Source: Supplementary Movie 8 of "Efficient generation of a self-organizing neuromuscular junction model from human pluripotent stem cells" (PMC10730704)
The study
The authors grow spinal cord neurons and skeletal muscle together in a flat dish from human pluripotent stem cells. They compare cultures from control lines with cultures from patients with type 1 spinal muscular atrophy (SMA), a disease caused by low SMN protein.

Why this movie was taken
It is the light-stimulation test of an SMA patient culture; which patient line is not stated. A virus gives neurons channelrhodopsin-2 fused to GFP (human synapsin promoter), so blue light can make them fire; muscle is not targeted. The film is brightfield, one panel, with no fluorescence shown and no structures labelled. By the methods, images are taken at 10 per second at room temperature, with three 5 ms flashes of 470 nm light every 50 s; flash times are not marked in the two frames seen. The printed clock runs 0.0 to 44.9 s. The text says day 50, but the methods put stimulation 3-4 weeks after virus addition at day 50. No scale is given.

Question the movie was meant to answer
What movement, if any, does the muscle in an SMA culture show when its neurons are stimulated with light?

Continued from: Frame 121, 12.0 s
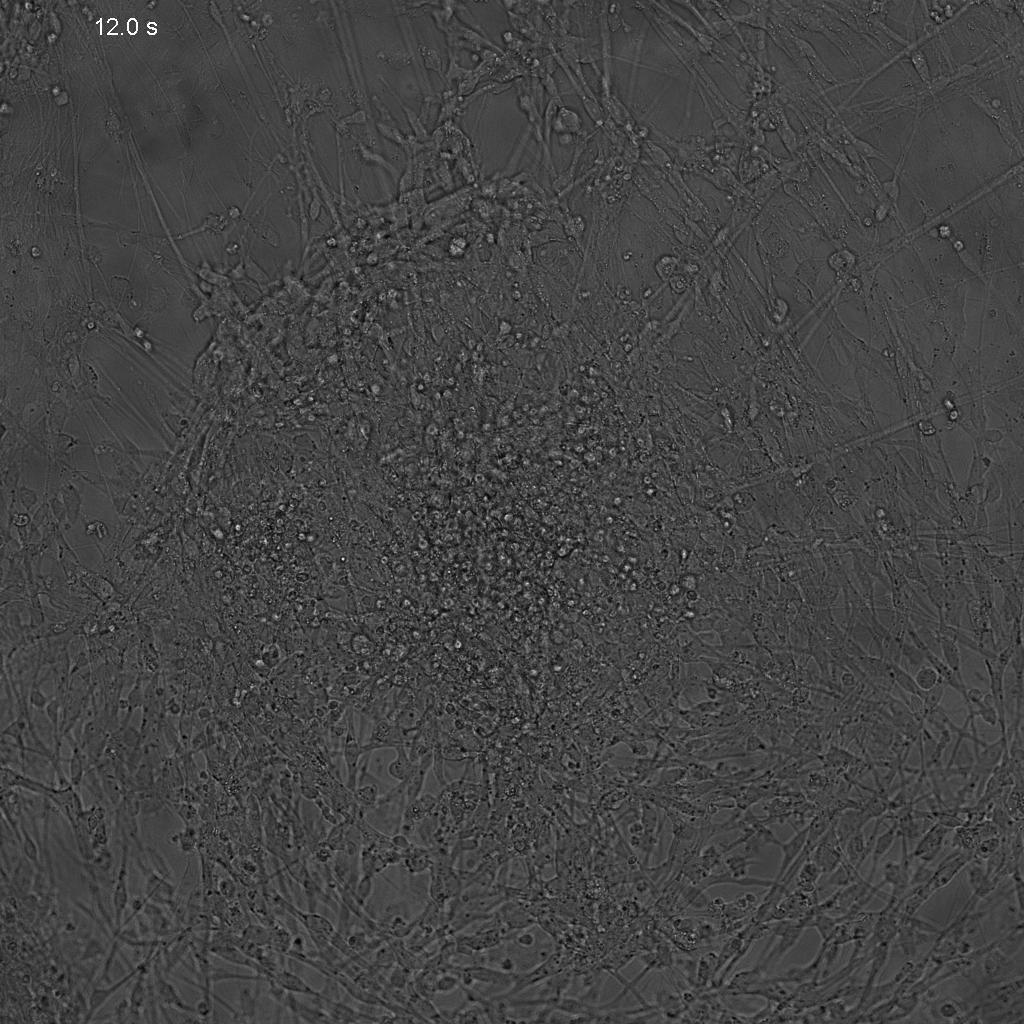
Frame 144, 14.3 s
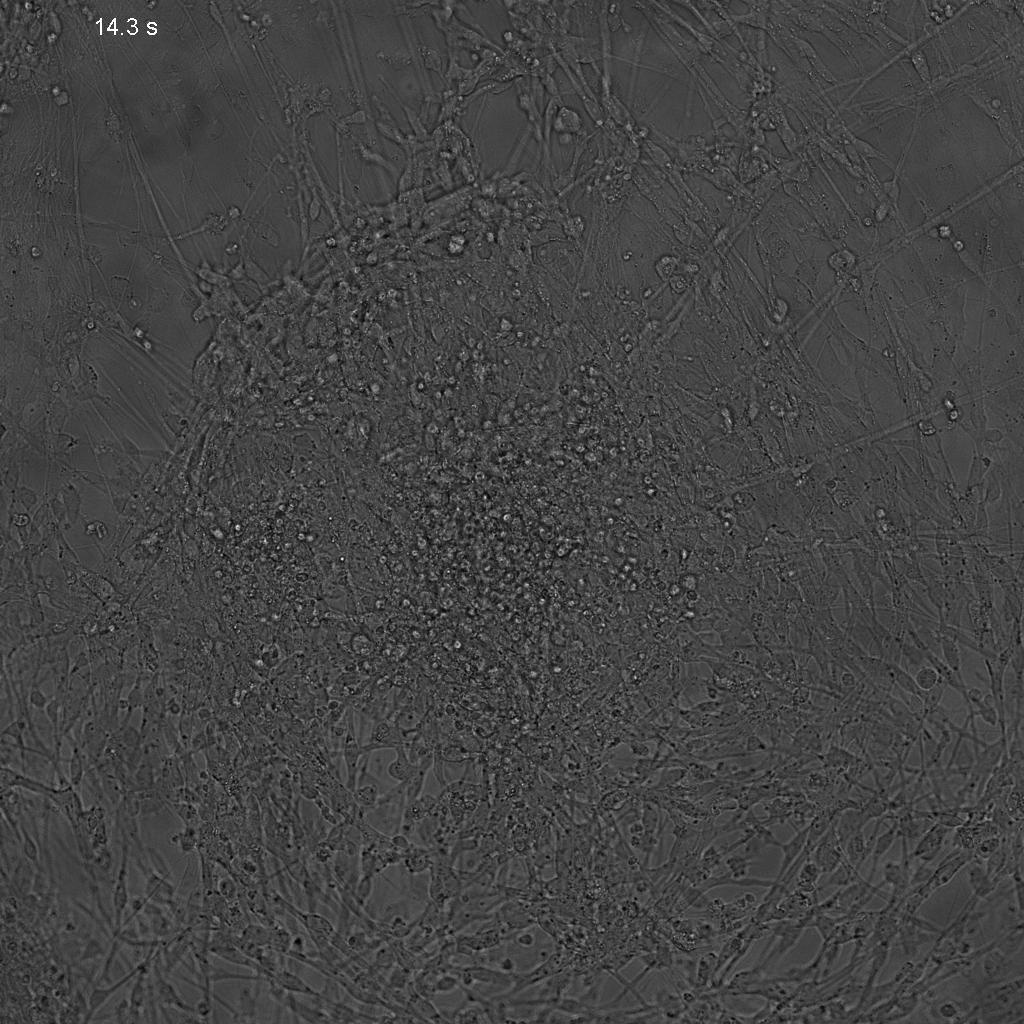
The patches that contracted near 11.7 s relax at different speeds between 12.0 and 14.3 s. The upper half of the mass spreads back within about a second. The group beyond the upper margin stays pulled until almost 14 s before letting go, and the lower right flank recovers slowly over the same period. The bright pair inside the upper margin drifts back outward, with one small further tug near 13.5 s. New strokes begin elsewhere: the strip along the upper right flank near 12.2 s, the outermost lower-right mesh near 12.4 s, and the link between the lower mass and the right flank near 13.2 s.

The left-edge strands and the lower-left cells stay in place. Cells return close to where they started, so the adhesions hold and the mesh behaves elastically. Even if one trigger started the earlier burst, the patches fall out of step at once, which shows that each sets its own recovery and its own next discharge.

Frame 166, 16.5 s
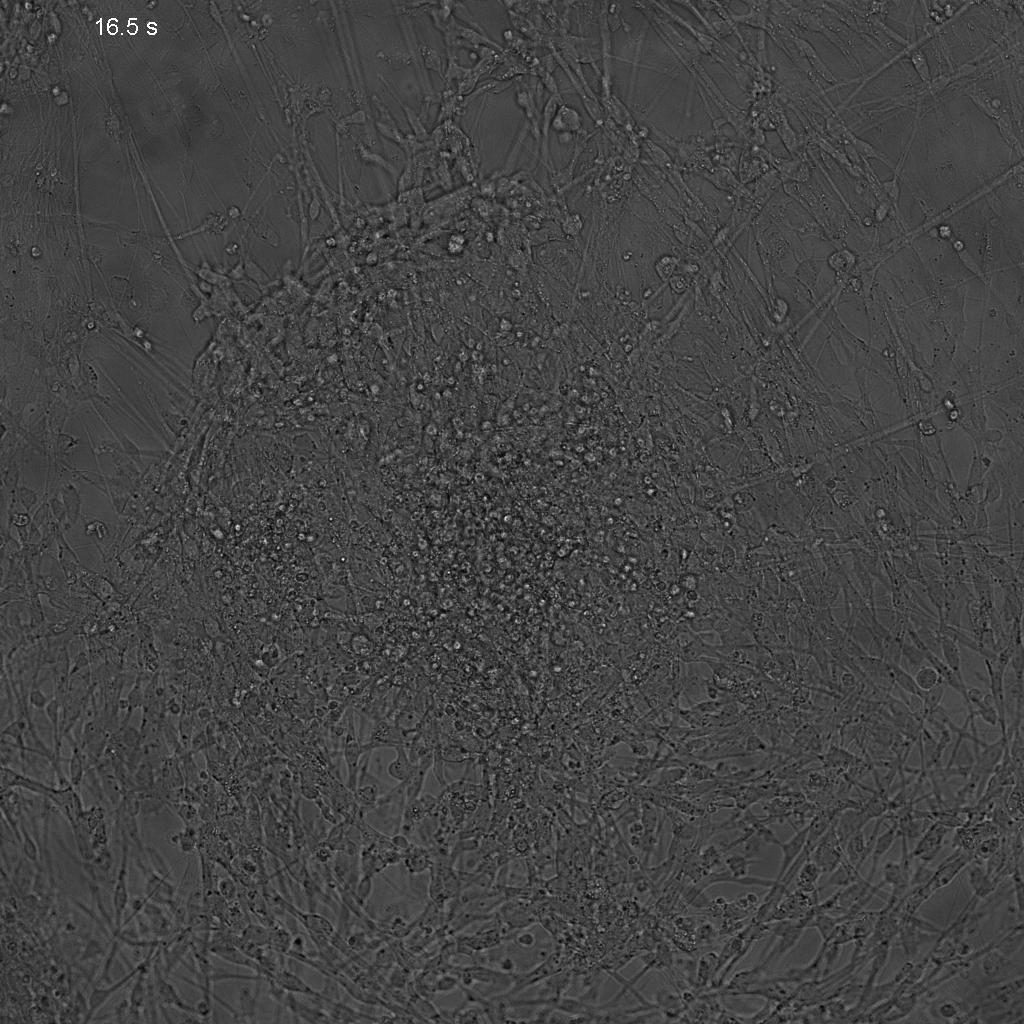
The densest part of the mass contracts again between 14.3 and 16.5 s: its rounded cells draw together at about 15.1 s and ease apart over the next second. These cells ride on the movement, so contracting fibres probably lie beneath or among them. The strip along the upper right flank shortens near 14.9 s, the outermost lower-right mesh near 14.7 s and the link from the lower mass to the right flank near 15.2 s. The gaps just below the mass on the right change shape when the lower right flank is pulled in from about 16.3 s, some 4.5 s after its last stroke.

The group beyond the upper margin has settled into its relaxed position, so it took no part in the strokes near 15 s. Different patches join on different occasions, which argues against a single drive reaching all of them, though a drive that often fails at weak junctions could look similar.

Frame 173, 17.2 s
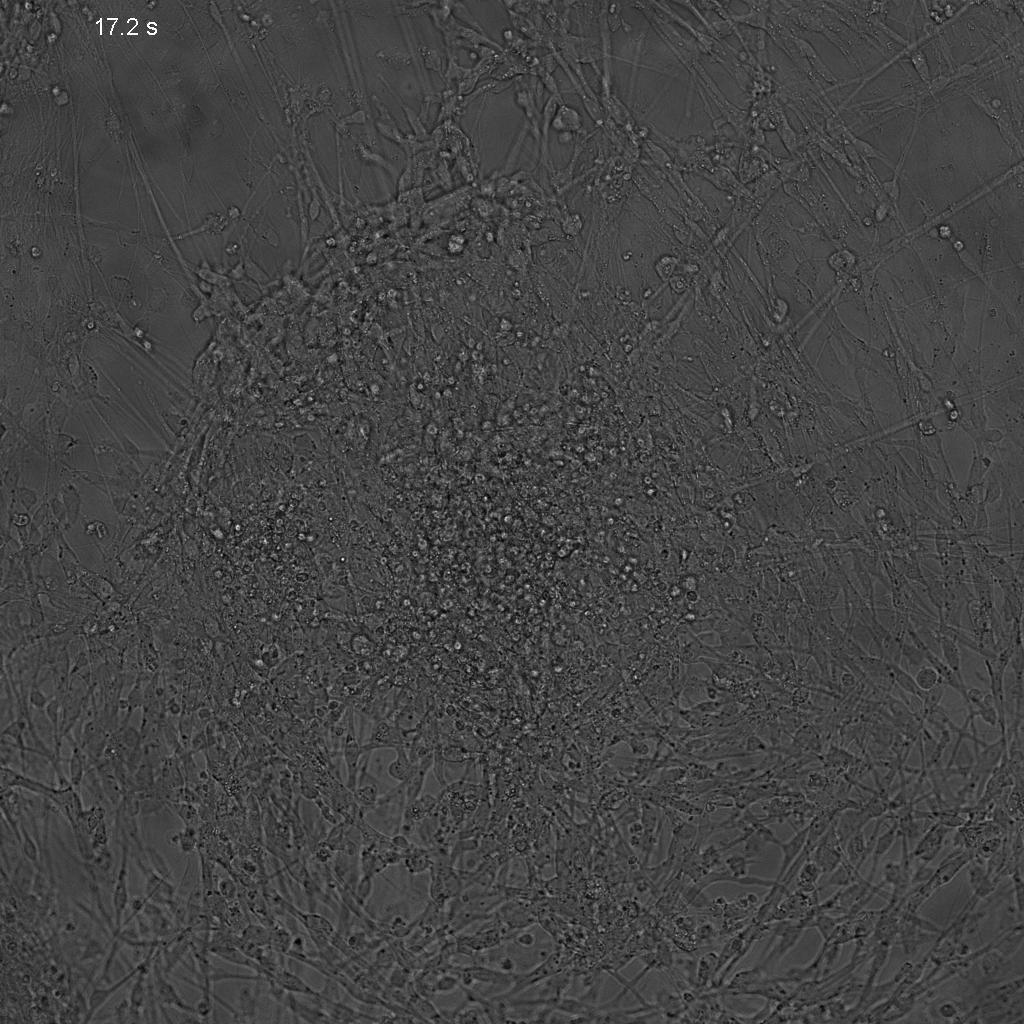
The lower right flank finishes its stroke between 16.5 and 17.2 s and stays pulled toward the mass. The link between the lower mass and the right flank shortens again near 17.1 s, about 1.9 s after its last stroke, which is close to the spacing it has kept throughout. The outermost lower-right mesh also begins a stroke then, about 2.4 s after its own last one.

The upper half of the mass is between contractions, its cells only easing back, and the group beyond the upper margin is at its relaxed position. Two patches therefore beat regularly at different rates while others pause. Steady rhythms of this kind are seen in cultured myotubes derived from pluripotent stem cells with no neurons added (PMC5760720 reports spontaneous contraction), so no motor neuron is needed to explain them. One flash train could not drive both rhythms beat for beat.

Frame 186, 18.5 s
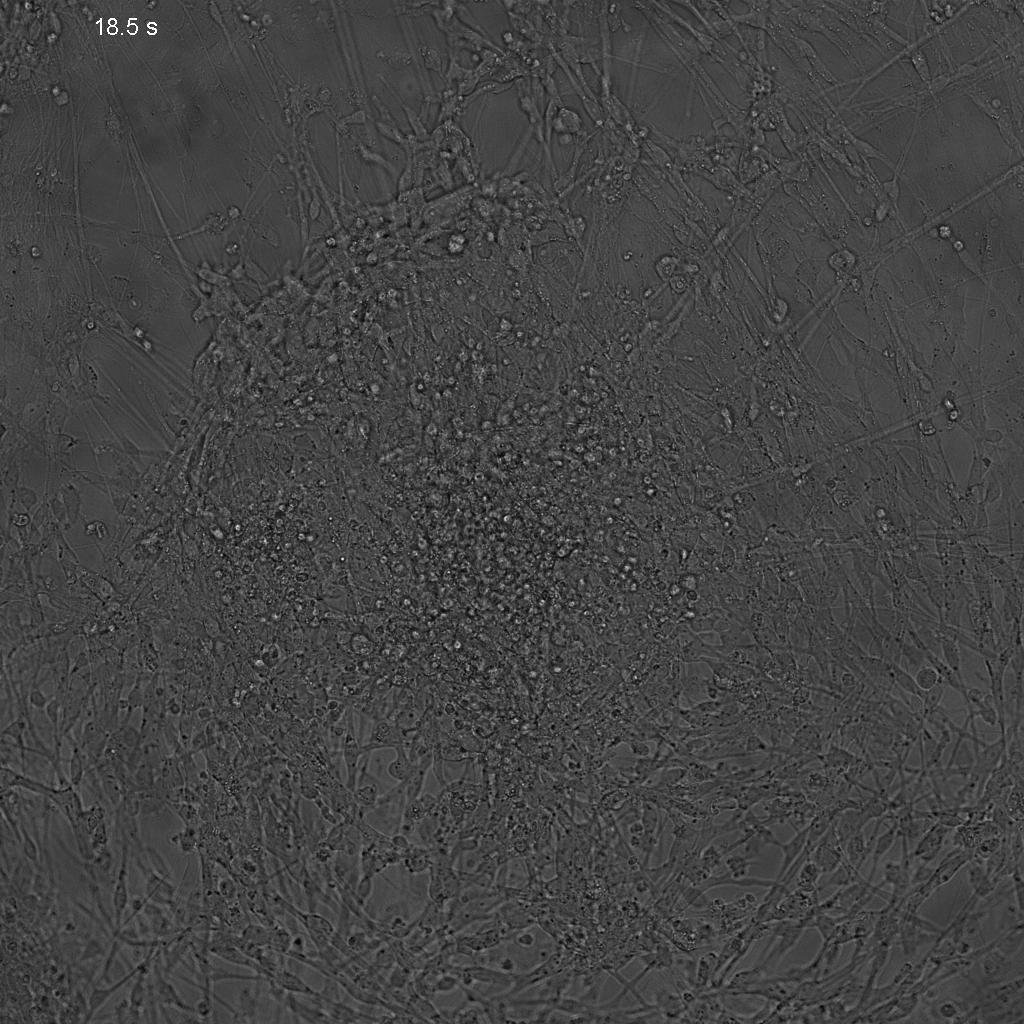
The group beyond the upper margin and the upper half of the mass both contract at about 17.6 s, within this 17.2 to 18.5 s interval. The group is carried inward by several times the movement of the strands beside it, after resting for about 3 s, and one rounded cell changes from angular to fuller as it is pulled. The strip along the upper right flank shortens near 17.3 s and the mesh low on the right flank near 17.8 s. The main lower right flank, pulled in since 16.3 s, begins to let go.

The upper margin and the mass also started together near 11.7 s, so they may share a nerve or be mechanically linked, since pulling on one fibre can stretch and excite another. Their solo strokes, such as the mass near 8 and 15 s, show that any link is loose. A flash is a further possibility that this movie cannot test.

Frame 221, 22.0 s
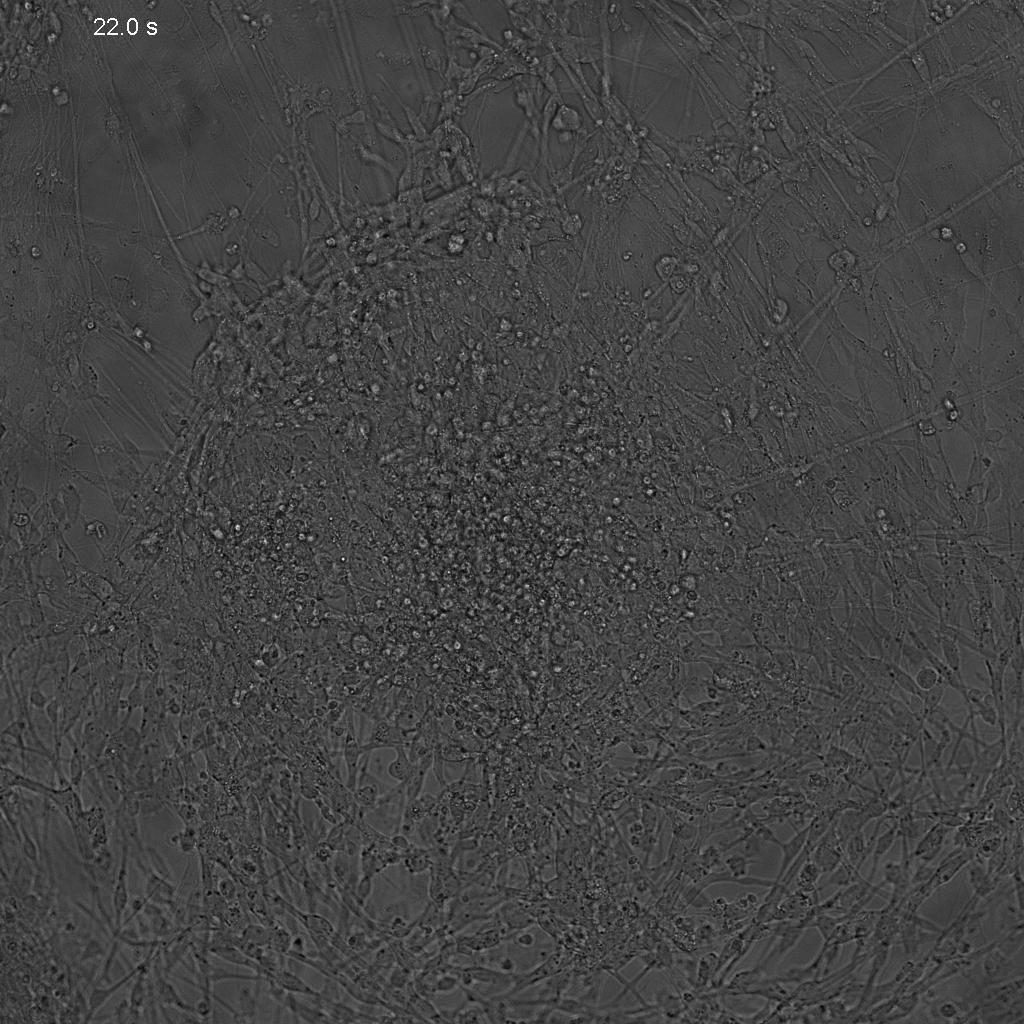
Most of the active patches contract at least once between 18.5 and 22.0 s. The upper half of the mass draws together near 19.4 and again near 21.3 s. The bright pair inside the upper margin is pulled inward at about 19.7 s, more weakly than in the pull that began near 9.2 s, and returns by about 21 s. The link to the right flank shortens near 19.0 and 21.0 s, keeping its two-second rhythm, and the lower right flank is pulled toward the mass at about 21.4 s. The group beyond the upper margin lets go and settles at rest. The upper right flank shortens near 20.2 s, and tissue just beside that strip shifts once from about 21.2 s.

In stem-cell-derived motor neurons from SMA patients, low SMN makes the cells hyperexcitable (PMC4507262). Extra spontaneous firing could therefore cause some of these strokes, but muscle that paces itself would look the same. Their scatter in time shows no common trigger.

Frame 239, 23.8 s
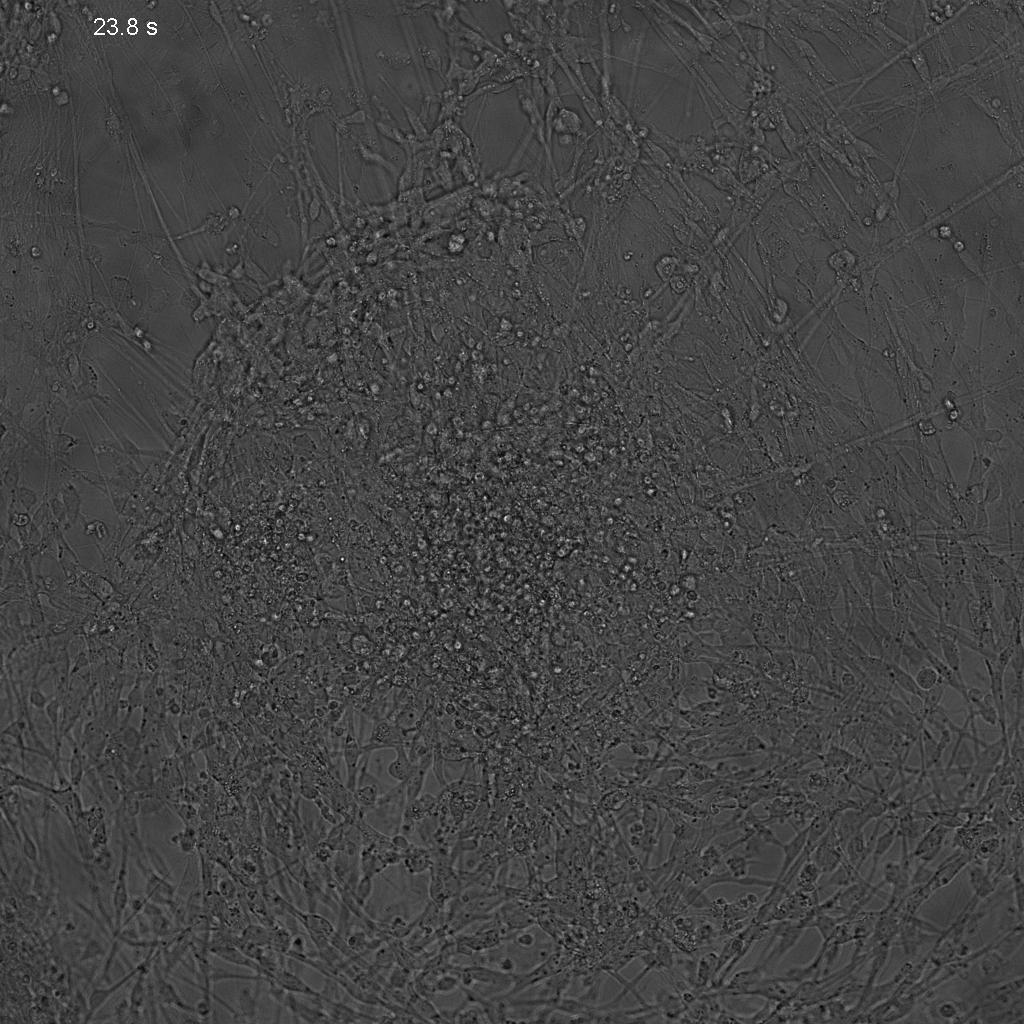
The group beyond the upper margin makes a strong pull between 22.0 and 23.8 s. It starts near 22.5 s from its relaxed position and carries several cells inward along the strands they sit on, while strands farther out stay put. The upper half of the mass, drawn together near 21.3 s, has relaxed by about 23 s. The lower right flank stays pulled in until about 23 s and then begins to ease back. The link to the right flank shortens again near 23.0 s and the strip along the upper right flank near 23.1 s.

A single loose cell rocking in the medium would not move its neighbours in the same direction with a fast pull and a slow return, so contraction is much the better reading for the upper group. It starts while the mass is relaxing, so the two patches that sometimes fire together are independent here.

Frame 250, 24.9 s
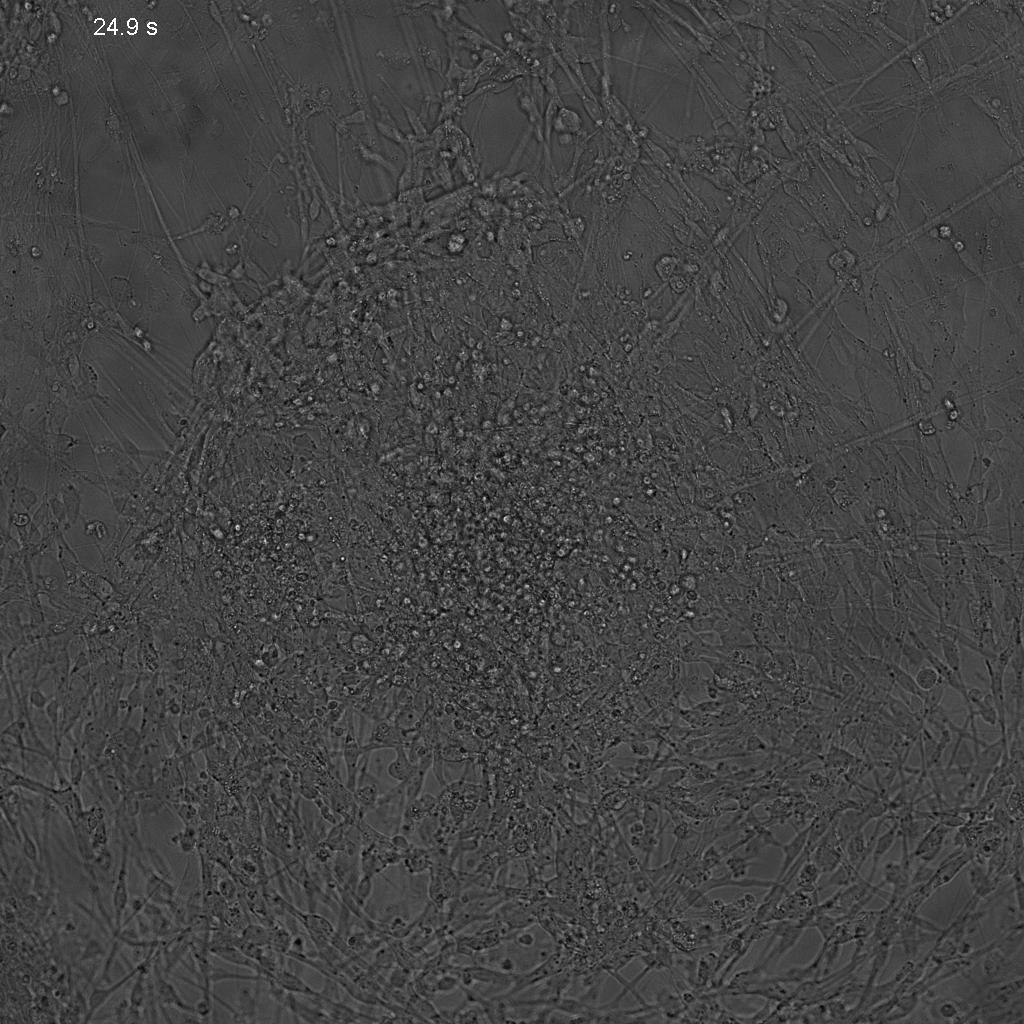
The upper half of the mass contracts again near 24.3 s, within this 23.8 to 24.9 s interval, about 3 s after its last stroke. Strokes in the outermost lower-right mesh and low on the lower right flank start at almost the same moment. The main lower right flank is relaxing, and the group beyond the upper margin holds its pull until about 24.5 s before starting to let go.

Three patches begin within about 0.2 s while three others are at different points of their own cycles. With several patches each repeating every 2 to 5 s, such overlaps are expected by chance, so this one is weak evidence for a flash. The contractions in the mass are as large as earlier ones, so the fibres show no sign of fatigue or of running short of stored calcium.

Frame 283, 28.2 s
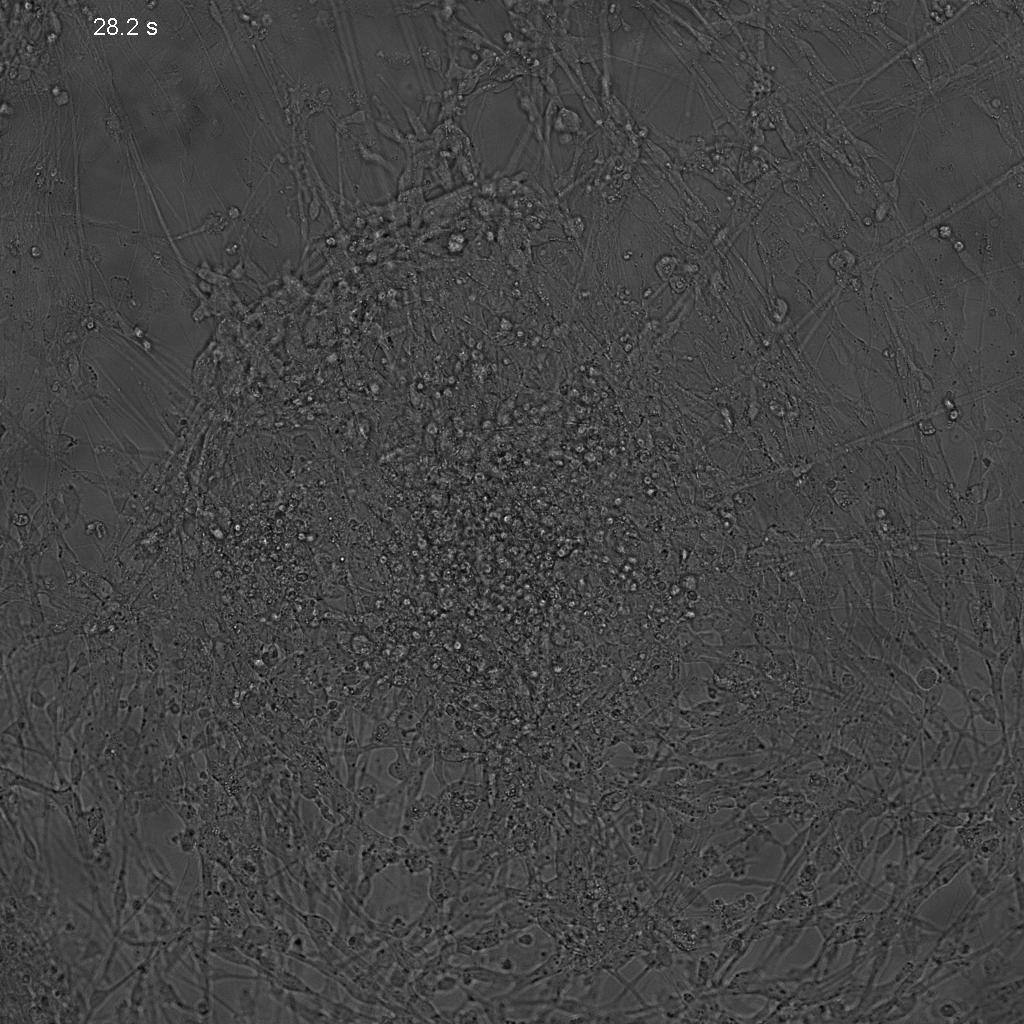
Several patches contract close together between 24.9 and 28.2 s. The strip along the upper right flank starts near 25.8 s, then the lower right flank, the group beyond the upper margin, the upper half of the mass and the outermost lower-right mesh all start between about 26.3 and 26.7 s. The group beyond the upper margin had relaxed only just before this new pull. The link to the right flank fires near 25.1 and 27.0 s, outside the cluster, and the mesh low on the flank near 27.3 s.

This resembles the burst near 11.7 s and is the other moment at which a light response might be suspected. The starts are spread over several tenths of a second, longer than transmission from one flash would need, and each patch arrives about when its own rhythm predicts. The patches repeat at different rates, between about 2 and 5 s, so one train of flashes cannot be driving all of them beat for beat.

